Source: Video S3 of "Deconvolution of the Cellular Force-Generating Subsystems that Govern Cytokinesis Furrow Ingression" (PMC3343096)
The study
The authors build a computational mechanical model of a dividing cell of the social amoeba Dictyostelium discoideum. They simulate cytokinesis with different sets of stresses (adhesion, protrusion, myosin II contraction, cortical tension) and compare the simulations with films of real cells.

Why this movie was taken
It is an experimental recording, not a simulation, used for comparison with the model of cells lacking myosin II. The caption says "myoII cell"; the text makes clear this means myoII null, on an adhesive surface. The methods list the myoII null strain as mhcA (HS1) carrying pLD1A15SN and GFP-tubulin. The images are greyscale and match the time-lapse DIC described (40x, N.A. 1.3 objective with 1.6x optivar), so no fluorescent marker appears to be shown. Single panel with several cells in the field; no label marks the cell of interest. Frames are 2 s apart; 187 frames, about 6 min. No clock or scale bar is printed.

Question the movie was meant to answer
How do the shape of the cell and its furrow change over time during cytokinesis on a surface when myosin II is absent?

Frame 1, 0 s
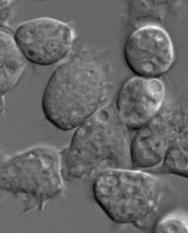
These are *Dictyostelium* amoebae lacking the myosin II heavy chain, crowded on an adhesive surface. In a wild-type cell, the anaphase spindle directs myosin II filaments to the equatorial cortex, where they pull on crosslinked actin while Rac-driven actin protrusion and adhesion draw the two poles apart. As the furrow thins to a bridge, cortical tension and curvature raise pressure and help squeeze cytoplasm into the daughters. Without myosin II, cells in suspension generally fail to divide and become large and multinucleate, but attached cells can still furrow through traction, protrusion and passive cortical mechanics. The movie tests how far those remaining forces shape division.

No cell has a clear cleavage furrow yet. The best candidate for division is the large oval cell left of centre: its cytoplasm is finely and evenly granular, without the large vacuoles of its neighbours, as is typical of mitotic *Dictyostelium*. It is probably in mitosis, although DIC shows no spindle and the GFP-tubulin is not displayed. One side has a smooth, steep edge, while the other thins into a ruffled margin, suggesting it is spread and gripping the substrate. Nearby cells look like interphase cells, some with spiky, substrate-attached extensions; two rounder, vacuolated cells press against each other, and this contact should not be mistaken for a furrow.

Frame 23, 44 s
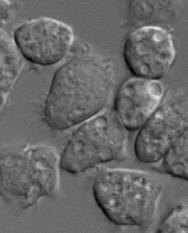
The presumed mitotic cell is starting to change from an oval into a more elongated, two-ended shape, probably around anaphase. Its far margin was already ruffling. From about 22–30 s the formerly smooth opposite end also puts out short, spiky projections, while the flank facing open substrate goes from convex to nearly straight. Protrusion at both ends with quiet sides is the pattern expected when actin assembly concentrates at the poles. The new projections probably help this end grip the substrate, so that the poles can pull against each other without myosin II. The flank is flattened but not indented, so there is still no furrow. The opposite flank lies against a neighbour, so crowding may contribute to the shape, and simple repolarisation of an interphase cell is not excluded.

That neighbour draws in its spread margin and becomes more compact. Another, farther right, shifts its smooth, rounded rear away, showing that myosin II-null cells can still retract and remodel their edges.

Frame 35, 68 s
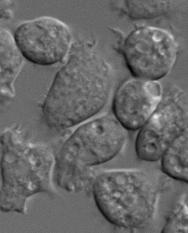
The presumed mitotic cell keeps lengthening between its two ends, but slowly, and still has no furrow. Its far end narrows and from about 60 s sends out spiky projections past the adjacent round cell. At the opposite end the steep edge softens, suggesting that this pole is thinning and spreading onto the substrate. Both flanks stay smooth and nearly straight as the middle narrows slightly. This fits poles driven by actin assembly and held by adhesion, with cortical tension keeping the sides taut. Anaphase remains a guess, because a migrating cell could look similar.

Its vacuolated neighbour reverses its earlier compaction: from about 48–52 s it pushes out a ruffled lobe that by 68 s bends the cell. The resulting notch is a pseudopod base, not a furrow. The lower-left cell also extends lobes separated by concave edges, as expected where tensed cortex spans adhesive sites. Protrusion is therefore vigorous without myosin II, and is not confined to the candidate divider.

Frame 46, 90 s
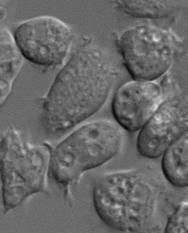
The presumed mitotic cell still has no furrow and is holding its stretched shape rather than advancing quickly. Its middle narrows only slightly. Fine projections persist at the far end and appear on the adjacent shoulder by 90 s, while the long flanks stay mostly smooth, apart from a small spiky tuft near the opposite pole. Actin-driven protrusion therefore remains biased toward the ends, and tension in the cortex, probably from crosslinked actin, keeps the sides taut. Division is still a guess.

The vacuolated neighbour retracts its ruffled lobe, mostly by 76–80 s, and becomes a smooth oval trailing a thin process, probably a retraction fibre still stuck to the substrate. Its notch largely disappears, confirming that it was a pseudopod base. The lower-left cell's broad foot also shrinks to a pointed tail from about 80 s. Such retraction without myosin II probably combines actin disassembly, adhesion release and passive cortical tension, the same kind of resources a dividing cell would have available for furrowing.

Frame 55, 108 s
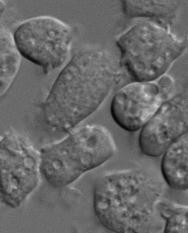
The presumed mitotic cell still has no furrow and is holding its stretched shape. The spiky tuft at its far tip disappears by about 96 s, while projections persist on the adjacent shoulder. As that end stays broad, protrusion seems to be shifting along the pole rather than driving it forward. The flank facing the round cell straightens further, as expected if tensed cortex spans two adhering ends. Division remains a guess.

The vacuolated neighbour loses its trailing process by 108 s and draws out a corner on its other side. Its upper edge becomes concave where it meets the candidate's near end, giving a shallow waist. With large vacuoles still present, this probably reflects adhesion and crowding, not cytokinesis. The lower-left cell retracts its point and compacts, while the upper-right cell turns from round to angular, extending a broad tip from about 100 s.

A smooth, rounded structure appears beside the round cell by 108 s. Its owner is unclear; a bleb would be surprising, since blebbing in *Dictyostelium* generally requires myosin II, so a small lobe or vacuole is likelier.

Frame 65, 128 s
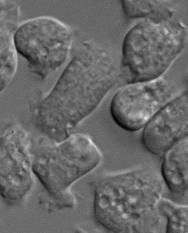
The presumed mitotic cell is now changing from a stretched oval into a near-cylinder, the strongest sign so far that it is dividing. Its near pole pushes outward with a ruffled margin, and by 122–128 s its far pole ruffles again too. Meanwhile the middle narrows and both flanks go from straight to slightly concave, with no distinct furrow yet. Poles crawling apart by actin assembly and adhesion would draw cytoplasm out of the middle, while tension in the crosslinked cortex probably pulls the sides inward without myosin II. Crowding could still contribute, and mitosis remains unproven.

The vacuolated neighbour repolarises: from 112–118 s it sends a thin lobe onto open substrate, which by 128 s is a neck ending in a ragged foot, while its rounded end draws back. Its waist has been replaced by this lobe, supporting migration rather than cytokinesis.

The rounded structure shrinks and, by 122–128 s, merges with the round cell as a granular lobe, so it probably belonged to that cell.

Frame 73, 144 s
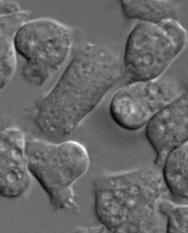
The presumed mitotic cell pauses as a near-cylinder, neither lengthening clearly nor forming a distinct furrow. Its far pole stays broad, with one shoulder spread against the upper-right cell, and its near pole keeps a thin, rough margin. By 142–144 s the vacuolated neighbour has pulled away from the near pole, yet the cylinder persists. This weakens crowding as its cause and favours adhesion at both ends with taut cortex between. Division remains unproven.

The vacuolated neighbour did not migrate toward its ragged foot, as I suggested: from 134 s the foot collapses into a narrow tail with spiky tips, probably retraction fibres, while the angular end rounds up and withdraws. Loss of adhesion followed by cortical tension could explain this without myosin II.

The round cell expands a granular lobe from about 138 s, and the upper-right cell forms a smooth-edged one by 142–144 s. The clefts beside these lobes are probably bases of protrusions, not furrows.

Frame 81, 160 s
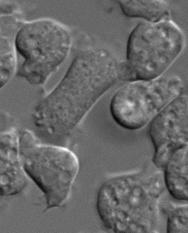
The presumed mitotic cell keeps its ends broad while its middle narrows slightly. The flank facing the round cell becomes a longer, smooth concave arc and the opposite flank is also gently concave, but there is still no distinct furrow. The near pole stays ruffled and knobbly, and a faint thin sheet persists beside the far pole. This continues to fit protruding, adhering poles with tensed cortex between them. By 158–160 s a granular bridge thickens between its far shoulder and the upper-right cell; which cell owns it is unclear, so I would not count it as polar spreading.

The vacuolated neighbour is repolarising. Its rounded end flattens and withdraws, erasing the notch by about 152 s, and its ragged foot narrows to a point. From 154 s the opposite corner pushes out a thin lobe, probably a new actin-driven front.

The upper-right cell's lobe merges back by about 154 s and its cleft vanishes, confirming that this was a protrusion base, not a furrow.

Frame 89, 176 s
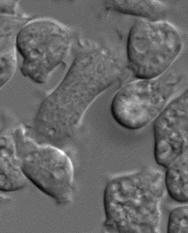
The presumed mitotic cell is now developing a broad, shallow waist, the first furrow-like shape in this movie. The flank facing the round cell deepens into a clear concave arc between two spread shoulders, while the opposite flank stays gently concave. The far pole puts out fresh ruffles from about 168 s; the near pole loses its knobs by about 174 s and becomes smoother and broader. Inward bending on both sides between wide, adhering ends fits passive furrowing, with polar traction and cortical tension probably thinning the middle without myosin II. The uneven depth suggests that adhesion differs between the flanks. Division is more likely but unproven.

The granular bridge at the far shoulder thins as material near the upper-right cell draws back, so much of it probably belonged to that cell.

The vacuolated neighbour retracts its spiky tail by about 166 s, then extends a thin lobe from the same end from 168 s. Its opposite lobe persists, so it has not settled on one front.

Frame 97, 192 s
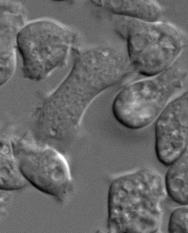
The presumed mitotic cell is deepening its broad waist, now more nearly on both sides, which strengthens the case for division. The arc facing the round cell lengthens as its far shoulder draws out between that cell and the upper-right cell, and the opposite flank bends inward more clearly below a widening far corner. From about 182 s this corner meets a projection from the upper-left cell, so cell contact may help anchor it. Ruffles on the far pole fade into a smoother, broad margin, while short spikes appear beside the near pole from about 186 s. The waist narrows only modestly, as expected if spread, adhering poles and tensed cortex thin the middle gradually without a myosin II ring. Division is still unproven.

The vacuolated neighbour collapses its finger-like projection by about 184 s into a low, ruffled margin facing the near pole, and its opposite foot narrows to a point, probably actin-rich fronts being withdrawn or rearranged. The upper-right cell sends out a thin lobe by 190–192 s.

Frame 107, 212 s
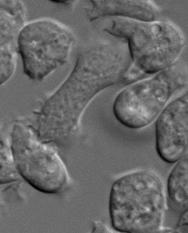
The presumed mitotic cell holds its broad waist and deepens it only slightly, still without a sharp furrow. The upper-left cell withdraws its projection from the far corner by about 206 s, yet the flank there stays gently concave. My suggestion that this contact helped anchor the corner is therefore weakened; substrate adhesion at the poles and tensed cortex are likelier supports. Short spikes sharpen beside the near pole by 206–212 s, so actin assembly there probably continues. A single small round vacuole that has sat in the near pole since before this interval disappears abruptly between about 196 and 198 s. This fits a contractile vacuole emptying, so osmotic regulation probably continues during division, though it could also have left focus. Slow narrowing would fit thinning without a myosin II ring, but division remains unproven.

The vacuolated neighbour commits more clearly to one front: from about 202 s it fills a lobe alongside the near pole with granular cytoplasm, while its pointed opposite foot rounds up. Its ruffled margin now presses close to that pole and could hinder its spreading. The upper-right cell likewise thickens its thin lobe into a blunt pseudopod. A small granular lobe appears between that cell, the round cell and the candidate's far shoulder by 206 s; its owner is unclear.

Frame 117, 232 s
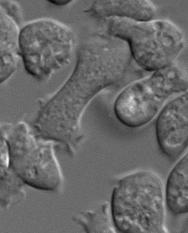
The presumed mitotic cell is strengthening both poles while its waist narrows only slightly, giving a clearer dumbbell without a sharp furrow. Its far pole flattens and broadens, with faint ruffles along the margin. From about 222–226 s its near pole pushes spiky projections onto open substrate, and by 232 s these form a ragged fringe at the corner. This is probably renewed actin assembly that widens the pole's grip. Both flanks stay smooth and concave, so traction at the ends and cortical tension between them could be draining the middle slowly without myosin II. Polar spreading outpaces furrowing here, and division remains unproven.

The vacuolated neighbour still presses against the near pole but does not stop this spreading, so any hindrance is at most local.

The round cell fills a lobe away from the waist with vacuole-rich cytoplasm from about 218 s; the resulting neck is probably a protrusion base. The small granular lobe at the candidate's far shoulder thins away by about 228 s, its owner still unclear.

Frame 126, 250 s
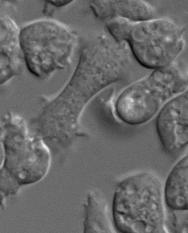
The presumed mitotic cell begins to thin its waist faster from about 240 s, still without a sharp furrow: the waist loses about a tenth of its width between 232 and 250 s. Nearly all of this comes from the flank facing away from the round cell, while the opposite flank hardly moves. At the poles, between 244 and 250 s the near pole's downward spike gives way to a faint, thin sheet on the open substrate, while a short spike persists at its side. This is probably actin shifting from ruffles to a flat, adherent lamella. The far pole raises a small knob from about 236 s and becomes less flat. Both flanks stay smooth and concave, so polar traction with cortical tension remains the likeliest explanation. Division is still unproven.

The vacuolated neighbour loses its pointed corner by 240 s and rounds up, withdrawing its body from the open substrate beside the near pole, though their margins still touch. This may free room for the new sheet.

A thin ruffle appears in the gap between the round cell's smooth end and the waist, faint from about 232–236 s and crescent-shaped by 248–250 s. A strip still separates it from the round cell's outline, and a diffuse, out-of-focus shadow lies beside it. It may therefore belong to a cell lying over the round cell and not to the round cell itself. It is probably actin-driven, and no longer touches the dividing flank by 248 s, so it is not part of the furrow.

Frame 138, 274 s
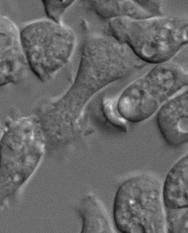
The presumed mitotic cell is now narrowing its waist more noticeably, to about half its width at the cylinder stage, while its far pole fans out. The dumbbell is clearer, though still without a sharp cleavage furrow. From about 262–266 s the far pole stretches both corners: one draws out a slender projection past the upper-left cell, and the other widens between the upper-right and round cells, with short spikes at its tip. Both flanks stay smooth and concave, but the narrowing is lopsided: the flank facing away from the round cell moves in, while the one facing it stays almost still. Nothing presses on the moving flank, so polar traction and cortical tension could be thinning the middle together without myosin II. The near pole does not widen to match. Its side spike lengthens by 254–258 s, then thins at its base, leaving a separate-looking tip that is probably still joined by a thin, adherent sheet. Division is likelier but unproven.

The vacuolated neighbour fills in its cleft by about 266 s and becomes a smoother oval along the near pole, possibly limiting its spread.

The ruffle beside the round cell grows into a thick, curved lip that stays outside that cell's sharp outline, so its owner remains uncertain. It is probably a macropinocytic ruffle or a new front. The round cell's neck largely disappears as its two lobes merge into a cylinder, supporting a protrusion base rather than a furrow.

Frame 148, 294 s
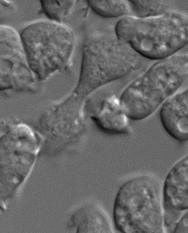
The presumed mitotic cell now forms a distinct cleavage furrow, making division by far the best reading. Between about 284 and 294 s, its broad waist tightens into a short neck, about a third as wide as the earlier cylinder, between a fan-shaped far half and a rough-edged near half. From about 286 s this is more than twice as fast as the preceding half-minute, and both flanks now move in. Both poles stay spread and the near margin creeps onto open substrate, so traction probably still draws cytoplasm outward. In modelling and measurements of *Dictyostelium*, a thinner neck also lets cortical tension raise the local pressure and squeeze cytoplasm into the daughters, which could explain this speeding up without myosin II. The halves remain joined. The near pole's separate-looking spike tip is gone by 284 s, probably reabsorbed.

The curved lip beside the round cell fills into a bulky, ruffled body by 294 s. As it fills, the bright relief inside the round cell's smooth end fades, mostly between 270 and 282 s, while that cell's outline does not shrink. This suggests that a second cell had been lying over the round cell and is now sliding off onto the substrate. A ring inside the body at 288–290 s may be a macropinosome. A thin sheet lies between this body and the neck; it is probably that body's own front, and by 290–294 s contact could affect that flank.

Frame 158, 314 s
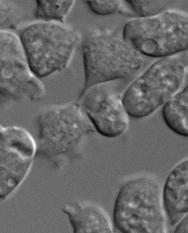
The dividing cell is in its fast late phase: its furrow thins from a short neck to a fine bridge, losing more than half its width between about 294 and 306 s. Two granular daughters of roughly similar area now sit at its ends, and the bridge still appears to join them, so abscission is not shown. This acceleration fits the earlier idea that as the neck thins, cortical tension and curvature squeeze its cytoplasm into the daughters, with no need for a myosin II ring. The daughters keep pulling too: the far one ruffles along its broad pole, and from about 304 s the near one extends a ragged projection onto open substrate while its body becomes squarer.

The ruffled body beside the neck fills its thin sheet with cytoplasm and smooths into an oval, so that sheet was its own front. It now has a distinct border with the round cell, which has not shrunk to match, so it is very likely a separate cell. It lies against the furrow and may partly hide the bridge. It may help the last narrowing, but it cannot be the main cause, because the thinning sped up before it arrived and the flank away from it also moves in.

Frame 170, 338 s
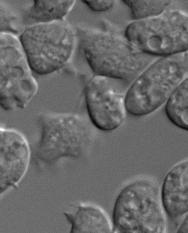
The daughters are now pulling apart, and the cell appears to be completing cytokinesis without myosin II. The bridge is still traceable at 318 s, with a tiny dark knot along it at about 318–330 s. From about 326 s it is drawn into fine, straight strands that run from the knot to the near daughter. They stay taut to about 334–336 s, and only blurred traces are left at 338 s. The far daughter's pointed tail shortens into its body as it extends between the upper-right and round cells. The near daughter draws back from the bridge, becoming a flat, concave-sided quadrilateral with thin sheets at its margins, as expected of cortex spanning several adhesive sites. The straightness of the strands suggests that opposed traction stretched the bridge until it failed, with tension retracting the stumps. Fading of the link strongly suggests abscission, but DIC cannot exclude a submicroscopic tether or show how the membrane sealed, and the last strands lie along the neighbouring cell's edge.

The smooth oval body beside the former furrow now has its own complete outline, supporting a separate cell. The vacuolated neighbour withdraws from the near daughter, so the two daughters' continued separation does not depend on that contact.

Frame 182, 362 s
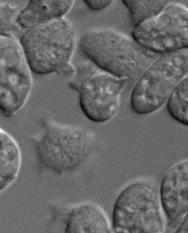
The daughters remain separate and are now reshaping individually, which supports completed cytokinesis without myosin II, although DIC still cannot exclude a fine tether. The last blurred strands beside the near daughter fade by about 344–346 s. The near daughter changes from a concave-sided quadrilateral to a rounder, domed cell, mostly after about 350 s, while short spikes and faint thin sheets persist around its margin. Some adhesions have probably let go, so cortical tension gathers the body while actin still maintains the edge. The far daughter loses its polar ruffles by about 350-354 s and becomes a smooth oval tapering between the upper-right and round cells, probably polarising toward that gap.

The separate cell beside the former furrow shortens and from about 350-358 s draws out a pointed corner along the far daughter's flank. A small dark projection also stands out on its opposite side from about 342–346 s, close to where the far daughter's tail withdrew; it may be this cell's own protrusion or a bridge remnant. The vacuolated neighbour continues to withdraw from the near daughter, so its rounding is not due to being pressed.

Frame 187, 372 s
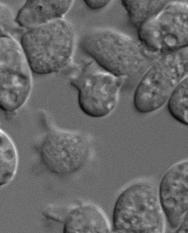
The daughters remain separate and are now remodelling as individual cells, with no sign of the furrow reopening or the halves rejoining. The near daughter continues to round up and loses its lower dark spike by 372 s, while one upper corner draws out into a slender, bent projection, mostly from 366 s. Its tip advances as the body pulls back slightly, so this is probably local actin assembly combined with cortical tension, not only a retraction fibre left behind. The far daughter keeps its smooth oval shape; shading deepens in the gap beyond its tapered end, possibly a thin sheet spreading there.

The separate cell beside the former furrow fills a lobe behind its small dark projection from about 366 s. The projection becomes a corner of that lobe, making a bridge remnant unlikely. Its opposite point blunts.

The upper-right cell shows a growing, round vacuole as its edge withdraws; contractile vacuole filling or a macropinosome is possible, though a focus shift could contribute.

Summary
These amoebae lack myosin II, yet the central cell divides while attached, apparently by letting polar protrusion and adhesion draw cytoplasm outward as crosslinked cortex keeps the sides taut. Its finely granular, vacuole-poor cytoplasm suggested mitosis at 0 s. Protrusion began at both ends by about 44 s, and the oval became a near-cylinder with ruffled poles by 128 s. A broad, shallow waist was clear from about 176 s, first formed mainly by the flank facing the round cell. It thinned slowly while the poles spread, then faster from about 240 s, now mainly through the opposite flank. From about 286 s it sped up again, to a short neck by 294 s and a fine bridge by about 308 s. Other work predicts this late speeding up, because curvature and cortical tension squeeze fluid from a thin neck; this movie does not measure those forces. The bridge was drawn into fine strands by about 326 s, which were taut until about 336 s and then faded. By 372 s one daughter had rounded and the other was a smooth oval. Neighbours meanwhile protruded, retracted and repolarised, also without myosin II.

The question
The movie answers the question of shape clearly for this one cell, and the question of cause only partly. The cell goes from oval (0 s) to cylinder (128 s), broad waist (192 s), short neck between a fan-shaped half and a rough-edged half (294 s), and separate daughters (338–372 s). Relative to the cylinder, the waist is about 85% as wide at 176 s, 70% at 232 s, 50% at 274 s, 30% at 294 s and 13% at 306 s. The furrow thus begins wide and uneven and accelerates as it thins. In the study's wild-type recording, also of one cell, the neck instead slows late, and a bridge with a swelling still links the daughters more than four minutes after it forms. Attached cells without myosin II can divide, with both poles spread throughout ingression. The frames do not show stresses, adhesions or the spindle. A neighbouring cell touched the neck only from about 290 s, after the acceleration began, so it is unlikely to be the main cause, but it may have affected the final thinning and separation. The final membrane sealing is not resolved.

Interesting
1. A ruffled cell, which probably had been lying over the round cell, slides down beside the furrow and touches it by about 290–294 s, during the steepest thinning. It lies between the daughters at 372 s and may have helped part them. In other *Dictyostelium* work, neighbours cross the furrow and aid separation, and they may be carried there by the divider's cortical flow after chance contact instead of by chemotaxis (PMC6562445). Its presence is clear; its origin and mechanical help are uncertain. Filming isolated dividers, and tracking differently labelled neighbours in mixed cultures, would test this.

2. Both daughters still look finely granular and vacuole-poor at 372 s, unlike their neighbours. Endocytosis and exocytosis are suppressed in early mitosis but recover during cytokinesis in wild-type cells (PMC7156592), so refilling with vacuoles may simply lag. One small vacuole in the near pole vanished abruptly at about 196–198 s, which fits a contractile vacuole emptying, so vacuole activity may not be fully stopped. I am moderately sure of the appearance, but not of the cause, because focus could hide vacuoles. Fluid-phase dextran and a contractile-vacuole marker would test it.

3. The near daughter rounds up within about 30 s of separation, while the far one stays elongated. Adhesion release combined with passive cortical tension could explain rounding without myosin II. The difference is clear, the mechanism a guess. Traction microscopy with an actin reporter, and removing cortical crosslinkers, would test it.

